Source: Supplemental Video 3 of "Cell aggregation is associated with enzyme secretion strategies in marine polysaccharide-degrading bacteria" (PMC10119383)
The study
The authors grow marine Vibrionaceae strains that differ in how much alginate-degrading enzyme (alginate lyase) they secrete, and use microfluidics, single-cell tracking and modelling to ask how secretion relates to the growth and spatial behaviour of cells.

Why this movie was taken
It is one of six, one per strain (a high and a low secretor from each of three species). This one shows Vibrio cyclitrophicus 1F111, chosen as the high secretor of its species, in one representative shallow chamber (0.56 µm high) fed with 0.1% alginate as the only carbon source, at 25 °C. Cells can divide in the chamber or leave it. Phase-contrast images were segmented and tracked by computer; the movie shows the resulting cell masks on black, not raw images. Cells traced to the same founder cell share a colour; the paper does not explain the dark green separately. Single panel; images every 8 min; printed clock from 01:36 h to 23:52 h. Scale bar 10 µm.

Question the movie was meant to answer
How do the number of cells and the positions of related cells change over time on alginate?

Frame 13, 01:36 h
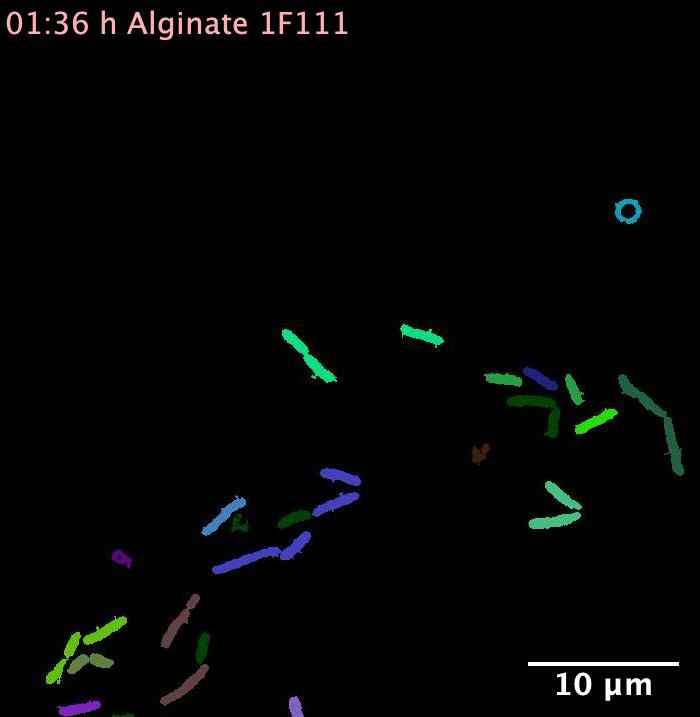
*Vibrio cyclitrophicus* 1F111 is living here on alginate, a polymer too large to import whole. In vibrios generally, secreted alginate lyases cut the chains, and the short oligomers enter through outer-membrane porins, are trimmed further and feed central metabolism. Because enzyme and oligomers diffuse, a cell can lose its products to neighbours or to the medium, and crowding can help by pooling them. A high secretor may depend less on crowding, since it could release enough product to feed dispersed cells. The chamber is about one cell thick, so the cells form a near-monolayer that they can grow in or leave. The movie tests whether kin stay together and how cell number balances division against departure.

At 01:36 h the population is sparse: roughly two dozen rods, mostly 2–3 µm long, from a dozen or so lineages, with the upper part of the chamber almost empty. Growth has already begun. Several lineages hold two to four cells, and sisters lie end to end or bent into a V at a shared pole, as after recent division. Most kin sit close together, though one lineage has a member several micrometres from its relatives. This early growth may partly use reserves carried over from preculture. The ring and ragged specks are probably not intact cells.

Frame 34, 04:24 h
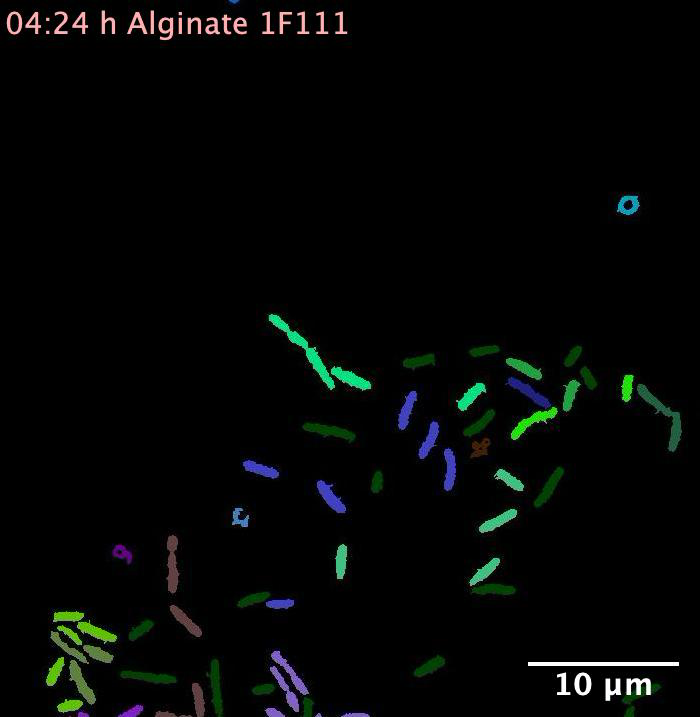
The population is growing on alginate and starting to mix: cell number slightly more than doubles in 2.8 h, to roughly 50–60. Since this is a net figure, division must outpace departure. One lone rod lengthens to about 4 µm and at 02:16 h leaves its place, as a rod of the same length appears about 6 µm away without a lineage label; by 02:32 h two half-length rods lie near there. It probably swam or drifted and then divided, while its label jumped to a speck that is not its descendant.

Kin behave differently. One lineage elongates and splits in place into an end-to-end chain of four, and two lineages at lower left pack side by side. Others disperse: a single sister ends up about 10 µm from its relatives, and a second family scatters through its neighbours. Such gaps exceed what growth alone would push, so brief swimming or drift is likely. Continued division among spaced cells fits enzyme products reaching dispersed cells, but neither enzyme nor oligomers are visible here.

Dark green probably marks cells with broken tracks, because some chain members switch to it and back; colours therefore undercount kin.

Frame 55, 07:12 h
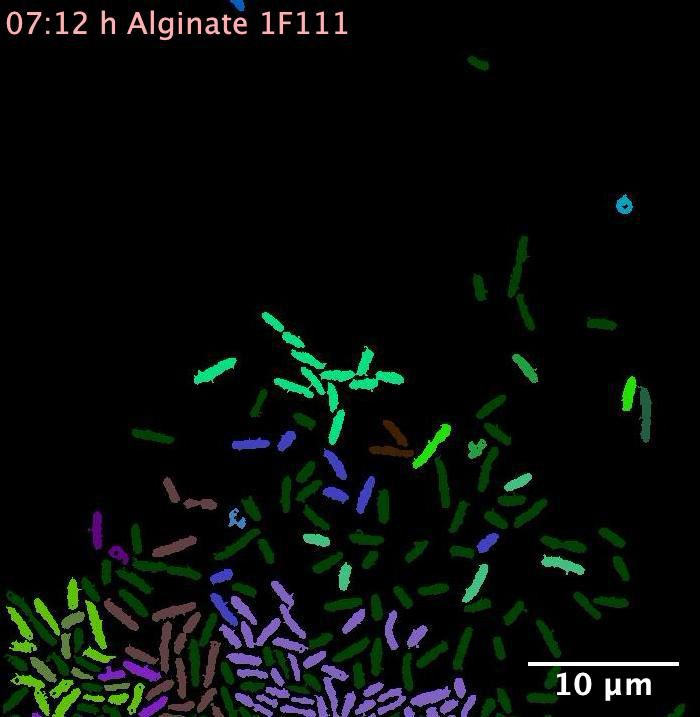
The population is now growing faster: cell number roughly triples in 2.8 h, to about 170–190, against slightly more than doubling before. Division accounts for much of this. Rising enzyme and oligomer levels could be speeding growth, though neither is visible.

Crowded lineages along the lower edge expand into blocks of aligned kin; one goes from a handful of rods to about 40. Their cells interlock at the borders with neighbouring families. The chain of four, still anchored at its far tip, divides and buckles into a branched cluster of about ten, probably because sisters adhere to each other or to the surface.

The dispersed families divide but hardly gain labelled members and keep changing position, so daughters probably leave or lose their labels. Unassigned rods roughly double mid-chamber in the last half hour, too fast for local division alone, so cells are probably arriving from elsewhere. Dark green therefore likely includes immigrants as well as the broken tracks suggested earlier.

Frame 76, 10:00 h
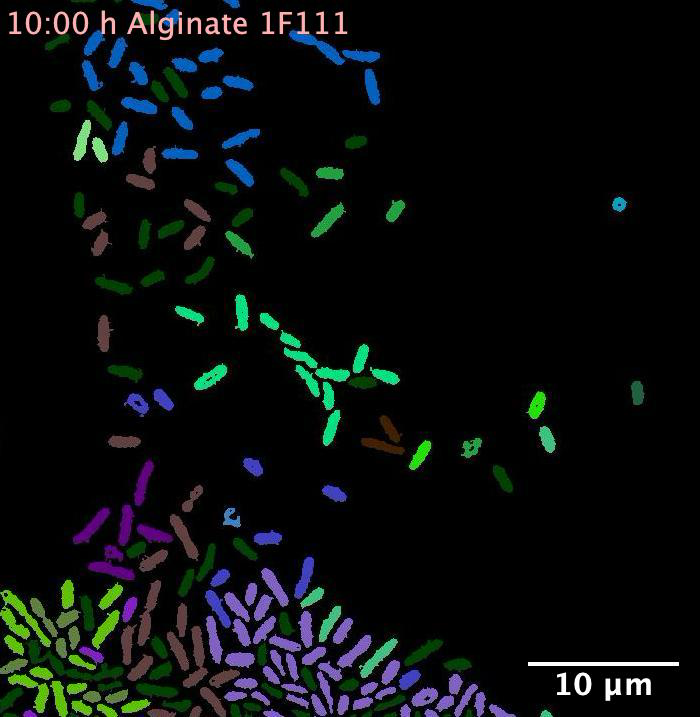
The population has stopped gaining cells and is redistributing. After roughly tripling, cell number holds near 185–200, so departures now roughly balance division plus arrivals. Loose rods reach the nearly empty upper chamber by 07:44 h. Their zone then thins from the right, and mid-chamber clears mainly between 09:04 and 09:36 h, losing about half its rods, while a patch gathers at upper left. Swimming could explain this, perhaps guided by nutrients, as could fluid movement. In another strain of this species, ZF270, alginate breakdown products trigger motility and dispersal from groups [PMC11493405].

Packed blocks along the lower edge persist, and the branched cluster keeps its shape with little net gain, probably because its cells adhere. At the right end, a rod of about 3.6 µm constricts by 07:28 h and is less than half as long by 07:44 h; its sister does not stay, so division there is followed by loss of a daughter.

In the upper patch, one family jumps from one labelled cell to about twenty in under 90 min, too fast to be clonal growth alone. Colours can therefore overcount kin as well as undercount them, correcting my earlier note.

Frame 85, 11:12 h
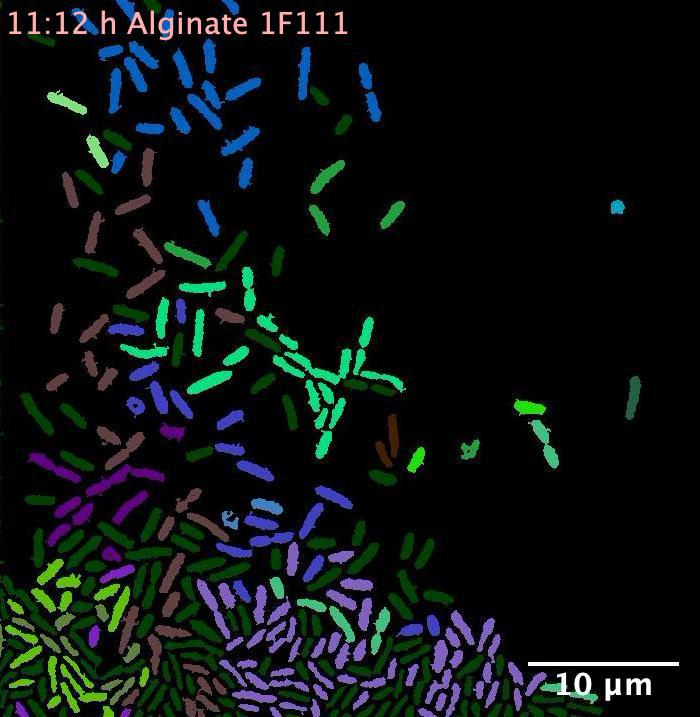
The population is growing again, so the plateau at 10:00 h was a pause and not a lasting balance. Cell number rises about 1.6-fold in 72 min, from about 200 to 310–330. The lower pack spreads upward and along the edge, and loose rods refill the strip joining it to the upper patch, ending mid-chamber's clearing. Division, perhaps with some immigration or better retention, now outpaces departure.

Growth does not require contact: the lone rod at far right lengthens from about 1.7 to 3 µm, a doubling time near 85–90 min, and another isolated rod constricts into two. The population as a whole doubles a little more slowly than that, so division alone could supply the gain. This supports usable alginate products reaching dispersed cells, whether from their own enzyme or from neighbours'.

The branched cluster gains cells while keeping its anchored core, which weakens my earlier picture of little net gain. Loose rods around it shift and reorient, whereas the upper family stays in the low to mid twenties of labelled cells, probably because daughters leave or lose labels. Unassigned rods multiply most in and above the pack, where crowding probably breaks tracks, so kin mixing there is hard to judge.

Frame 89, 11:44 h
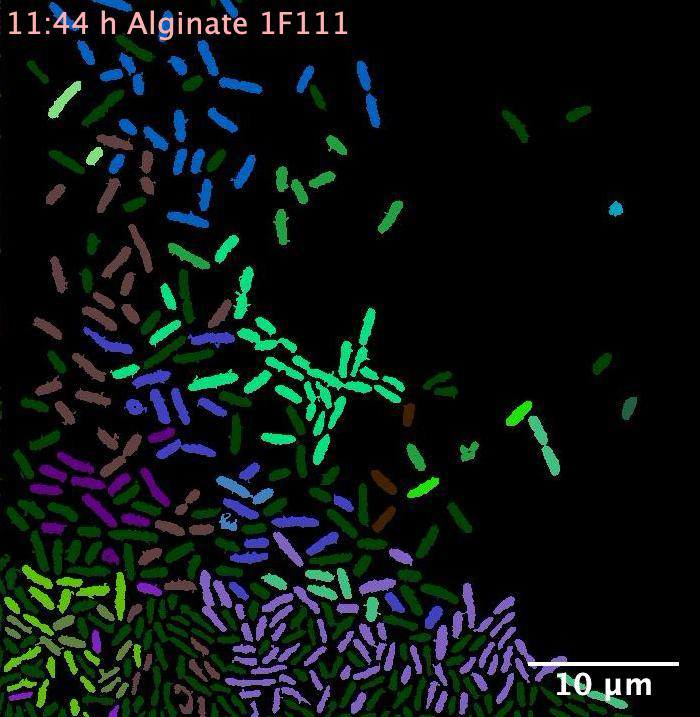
The population is still growing, and here division in place can be told apart from movement. Cell number rises by about a fifth in 32 min. One rod in the loose upper-left zone stays put, lengthens, constricts by 11:36 h and is two cells by 11:44 h, so well-spaced cells are obtaining carbon.

The far-right lone rod shows the same: it reaches more than 3 µm, constricts at 11:28 h, and at 11:36 h two half-length rods stand about 3 µm apart and remain there. The second is unassigned but is almost certainly the sister, so here a daughter lost its label and not its place near kin. A nearby pale-green rod also constricts and only one short labelled cell remains, so its daughter may have left or only lost its label. The branched cluster's core barely moves while its loose kin reorient from image to image, so attachment probably separates stayers from movers.

Unassigned rods also reach the empty upper right, most likely as migrants. In the lower pack, many cells regain lineage labels at 11:28 h and lose them again, so dark green there largely reflects broken tracks.

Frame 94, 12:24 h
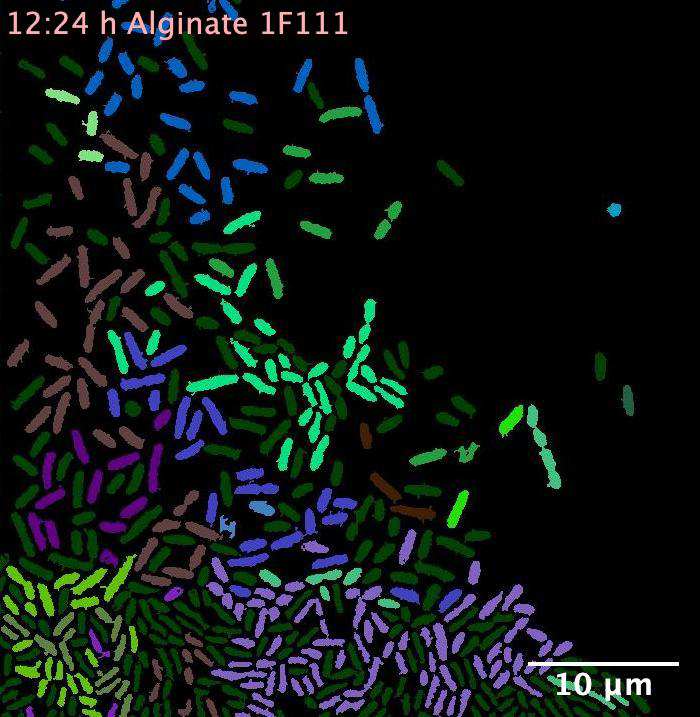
The population keeps growing, and its attached cells now give a rough growth rate. Beyond the branched cluster, an end-to-end pair stays fixed in place, lengthens from about 4 to 5.5–6 µm and constricts into at least three segments. If steady, that implies a doubling time near 80–90 min. Isolated rods are therefore still obtaining usable carbon, probably from diffusing alginate products. An isolated rod in the loose zone also constricts where it lies, and the longer pale-green rod divides by 12:08 h with both daughters remaining nearby.

Cell number rises, but apparently by less than this rate predicts, so departures probably still remove part of the offspring. In the upper right, one or two unassigned rods shift by many micrometres between images without founding a group, which suggests transient visitors.

The loose families reorient and intermix at their borders, yet most kin stay clustered. The branched cluster and lower pack briefly regain many lineage labels at 12:16 h, so their later loss reflects tracking, not replacement by immigrants.

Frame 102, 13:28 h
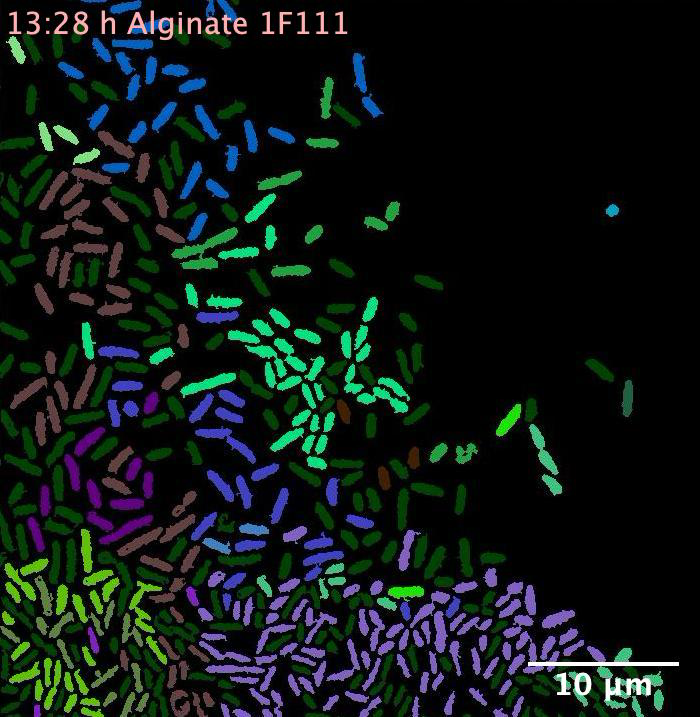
The population's growth slackens: cell number rises by only about 6% in 64 min, after nearly a fifth in the previous 40 min. Cells keep filling in where they are already dense, while isolated cells near the empty side add little length. In the loose upper-left zone, one family goes from about 15 to about 22 labelled cells, some stacking in parallel, probably through division and retention as cells crowd. Relabelling may add to that gain.

The anchored chain beyond the branched cluster appears to split into four short cells, yet lengthens only to about 6.5 µm, and the two far-right sister rods gain about 20% each, where their mother had doubled in under 90 min. My 80–90 min doubling time therefore no longer holds for these cells. Scarcer alginate products away from neighbours could explain slow growth, although unseen loss of a daughter could shorten the chain.

Attachment still separates kin. The branched cluster keeps its core, and one bright-green rod stays near the chain while its relative apparently moves about 6 µm to the pack edge, if tracking is right. The upper right gains no settlers, so visitors still fail to found groups there.

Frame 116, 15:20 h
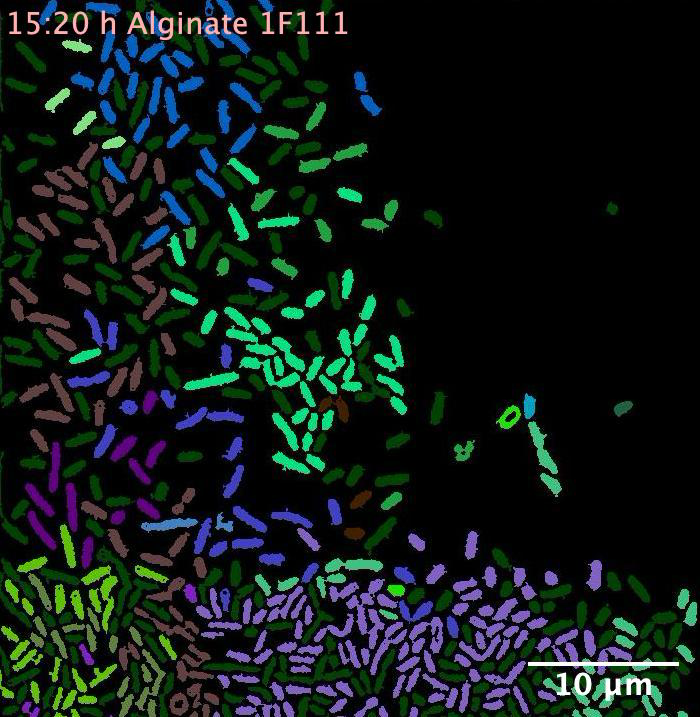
The population now expands slowly: cell number rises by only about a tenth in 112 min, so departures, slowed growth or both offset most of the division. Gains are local: the blue family near the top rises from the high twenties to the mid-thirties, perhaps partly by relabelling, and the lower pack spreads to the chamber's right side. Meanwhile loose rods between the pack and branched cluster thin out.

Among isolated cells, the far-right rod pivots, constricts by 14:48 h and is a single cell of about 1.2 µm by 15:04 h, and one cell of a fixed upper pair also ends at half length. Both fit division with a daughter departing. The anchored chain stays near 6.5–7 µm, so its growth has nearly stalled or is masked by shedding. The bright-green rod beside it shrinks to a hollow mask and may no longer be intact.

The branched cluster keeps its core, but the parallel stacks at upper left have loosened, so crowding there did not hold kin lastingly. Several upper-right visitors again vanish without settling.

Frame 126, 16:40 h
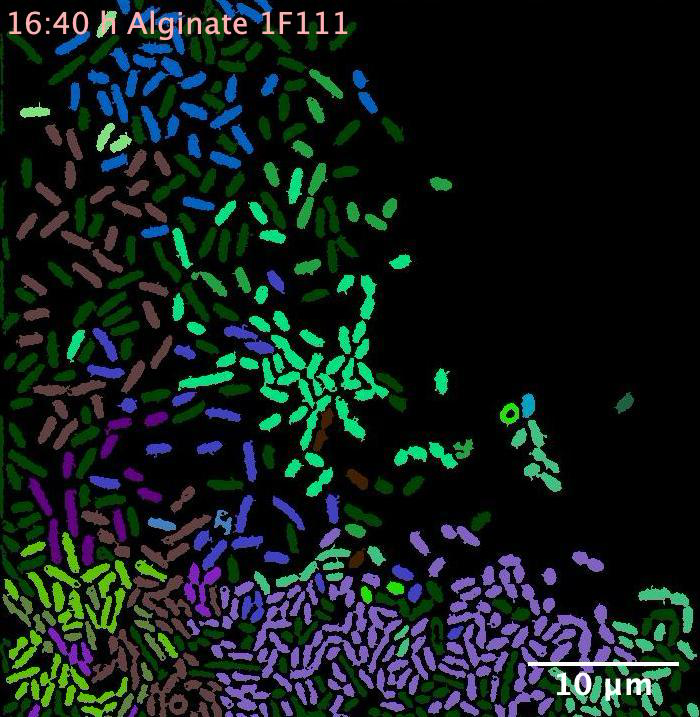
The population holds roughly steady overall, but rods now lodge beside attached cells on the emptier side. Beyond the branched cluster, the anchored chain keeps its straight backbone, and its middle segment constricts and divides in place by 16:40 h. By then two more rods stand against it, making a compact group with the chain's label. One of them stood there unassigned at 16:32 h, where nothing stood at 16:24 h, and the other probably came from about 2 µm away. They are most likely newcomers that took the label, so the chain itself still adds little length and my view that its growth had nearly stalled stands.

The branched cluster's core persists while its lower arm breaks up. Relatives appear farther out, and by 16:08 h one rod stands beside a ragged speck, where it constricts and divides; with neighbours that moved in, about four line up there by 16:40 h. Some movers therefore do resettle near kin and divide there.

Farther out, visitors still vanish, and the hollow mask stays undivided. The lower pack advances slightly at its right end, although its sudden gains in lineage labels are mostly restored tracks.

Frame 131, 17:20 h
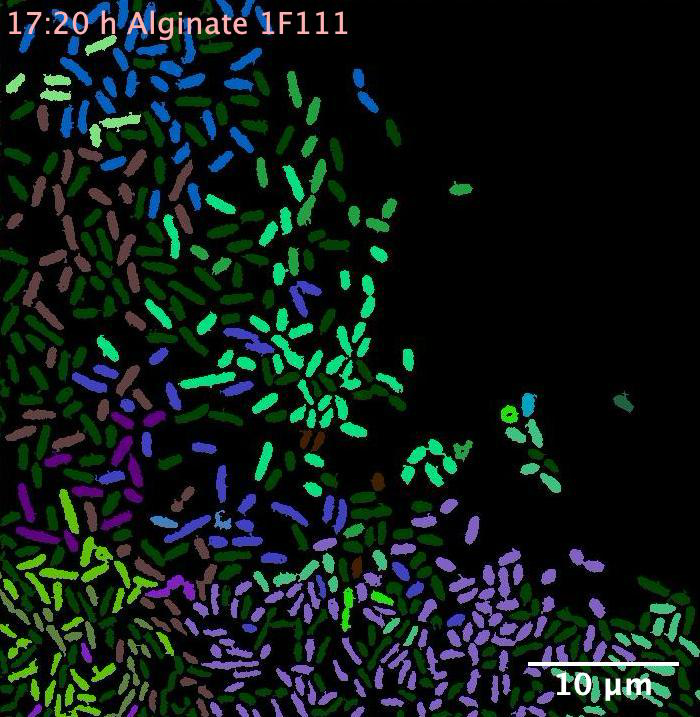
The population mostly reshuffles while still dividing, and total cell number changes too little to separate from tracking noise. In the loose upper-left zone, a pale-green rod lengthens to nearly 3 µm and becomes two by 17:04 h, with a third relative beside them by 17:20 h. These spaced cells therefore still obtain carbon, and kin can stay close while moving.

Around them, rods change position and angle between images, and families interlace at their borders. Yet a few cells barely move: a pair beyond the top family, another within the loose zone and a 3.5 µm rod beside the branched cluster, which hardly lengthens. Attachment probably varies among relatives and is not a property of whole lineages.

The branched cluster keeps its outer arm but its centre looks looser, partly through lost labels. The line beside the ragged speck goes from four rods to an arc of five between 17:12 and 17:20 h, probably by one arrival, while another member only regains its label. One isolated rod pivots within about 2 µm, perhaps weakly tethered, without dividing.

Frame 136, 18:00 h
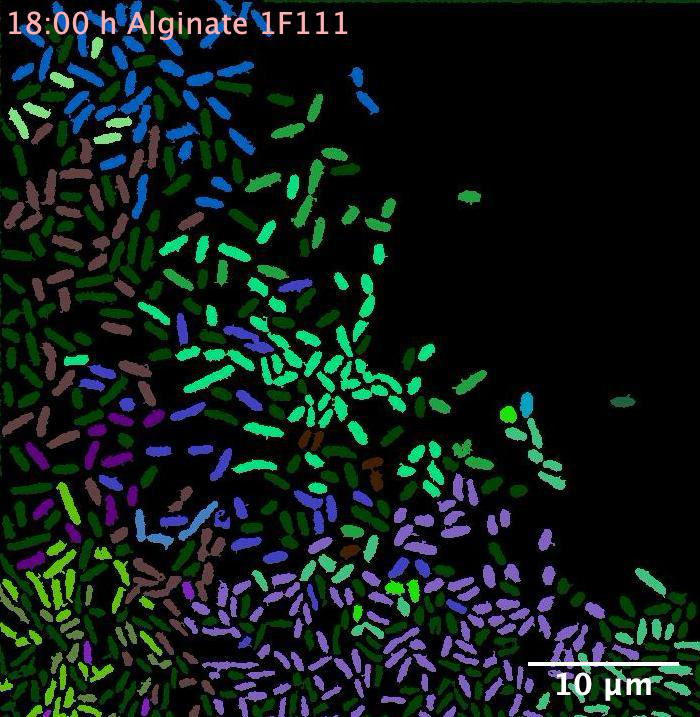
The population holds near its earlier size but closes the gap between its groups. Cells labelled as the lower pack's main family push a lobe up toward the arc beside the ragged speck from about 17:36 h, refilling the strip that thinned earlier. Division in the pack and short-range movement probably both contribute.

Some attached cells now make little net growth. The pair beyond the top family stays fixed without visibly lengthening over 40 min, and the 3.5 µm rod beside the branched cluster tilts but neither lengthens nor divides. That rod has many neighbours, so distance from shared alginate products alone is unlikely to explain its arrest; cells probably differ in physiological state.

One unbranched-family rod appears beyond the cluster by 17:36 h, then holds its place from 17:44 h while changing angle, as if loosely tethered. Farther out, the empty side gains no group. In the loose zone, a steel-blue rod becomes a U-shaped line of about four, too fast for growth, so relabelling or arrivals must contribute.

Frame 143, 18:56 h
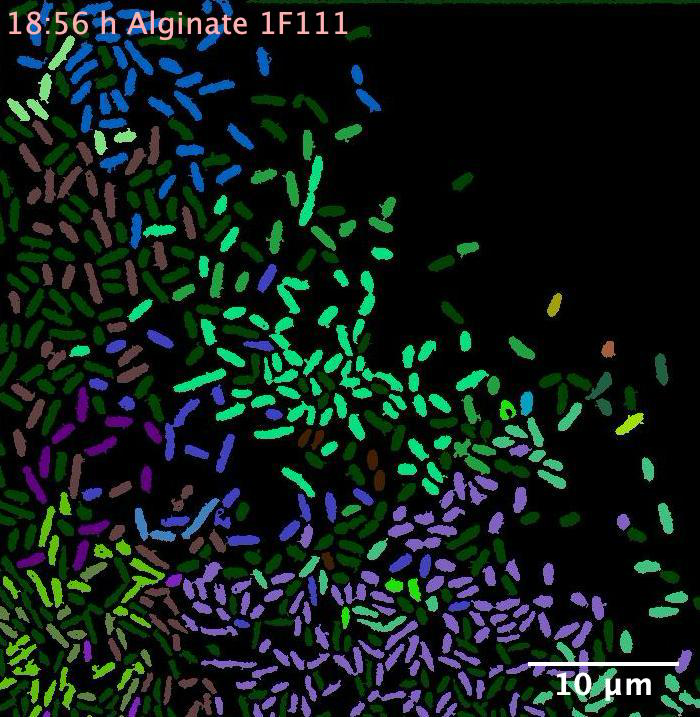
Cells are now colonising the empty side: a zone beyond the anchored chain that held almost one rod gains well over a dozen in 56 min, too fast for local division. At least three newcomers with new labels, the first by 18:24 h and two more by 18:40 h, hold nearly the same places through 18:56 h. I therefore correct my view that visitors there do not settle. New labels suggest arrivals, though lost tracks could mimic founders. Some migrants probably come from the lower pack, which loses about a tenth of its cells as its right end loosens and relatives string out along the chamber's right side.

Arriving and locally produced cells also fill the gap between the branched cluster's outer arm and the chain, making a mixed-lineage bridge. The isolated pivoting rod stays in place at about the same length, while two touching rods and a third appear near it within about 16 min and take over its label. So much new cell length cannot come from one short rod in that time, so these are arrivals and not its daughters. Growth remains uneven: the 3.5 µm rod beside the cluster still neither lengthens nor divides. Higher local density might pool alginate products and favour staying, but nutrients are unseen.

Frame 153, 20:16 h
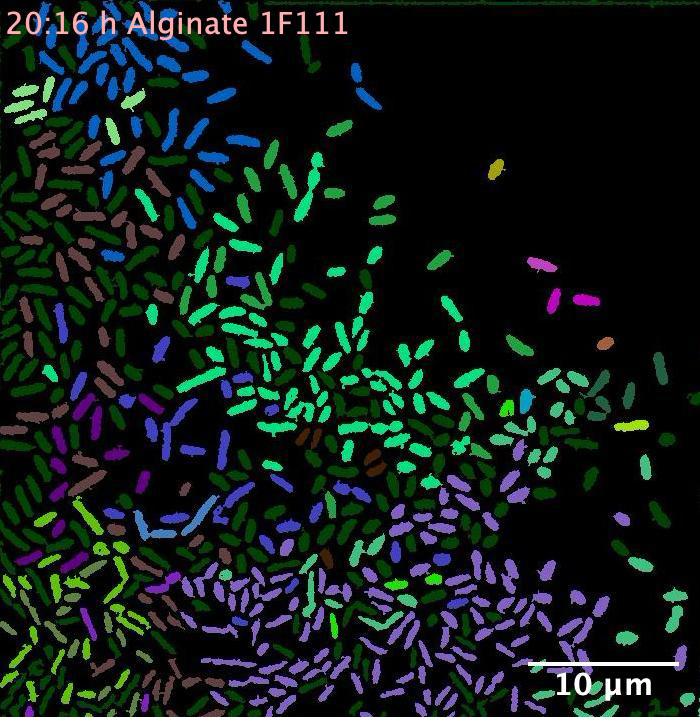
The foothold on the empty side holds and grows slightly, while total cell number changes little over 80 min, so departures, slow growth or both still cap the population. A settled rod about 1.5 µm long stays put, and two neighbours stand beside it by 19:52 h and remain at 20:16 h. That is too much new cell length for it to have produced in 16 min, so they probably arrived. Its label jumps to a neighbour, then to a rod farther out, while it gets a new one. A new label therefore need not mean a newcomer, which weakens part of my earlier evidence for arrivals.

Near the anchored chain, about three rods give way to roughly six short ones, consistent with division in place. Elsewhere growth looks slow. The pale-green family stays at six, its members reorienting but keeping close. The pair beyond the top family and the 3.5 µm rod neither lengthen nor divide. A fixed 4.5 µm chain shows clearer constrictions without lengthening. Nutrient limitation or slow physiology could explain this, though lost daughters may hide some growth.

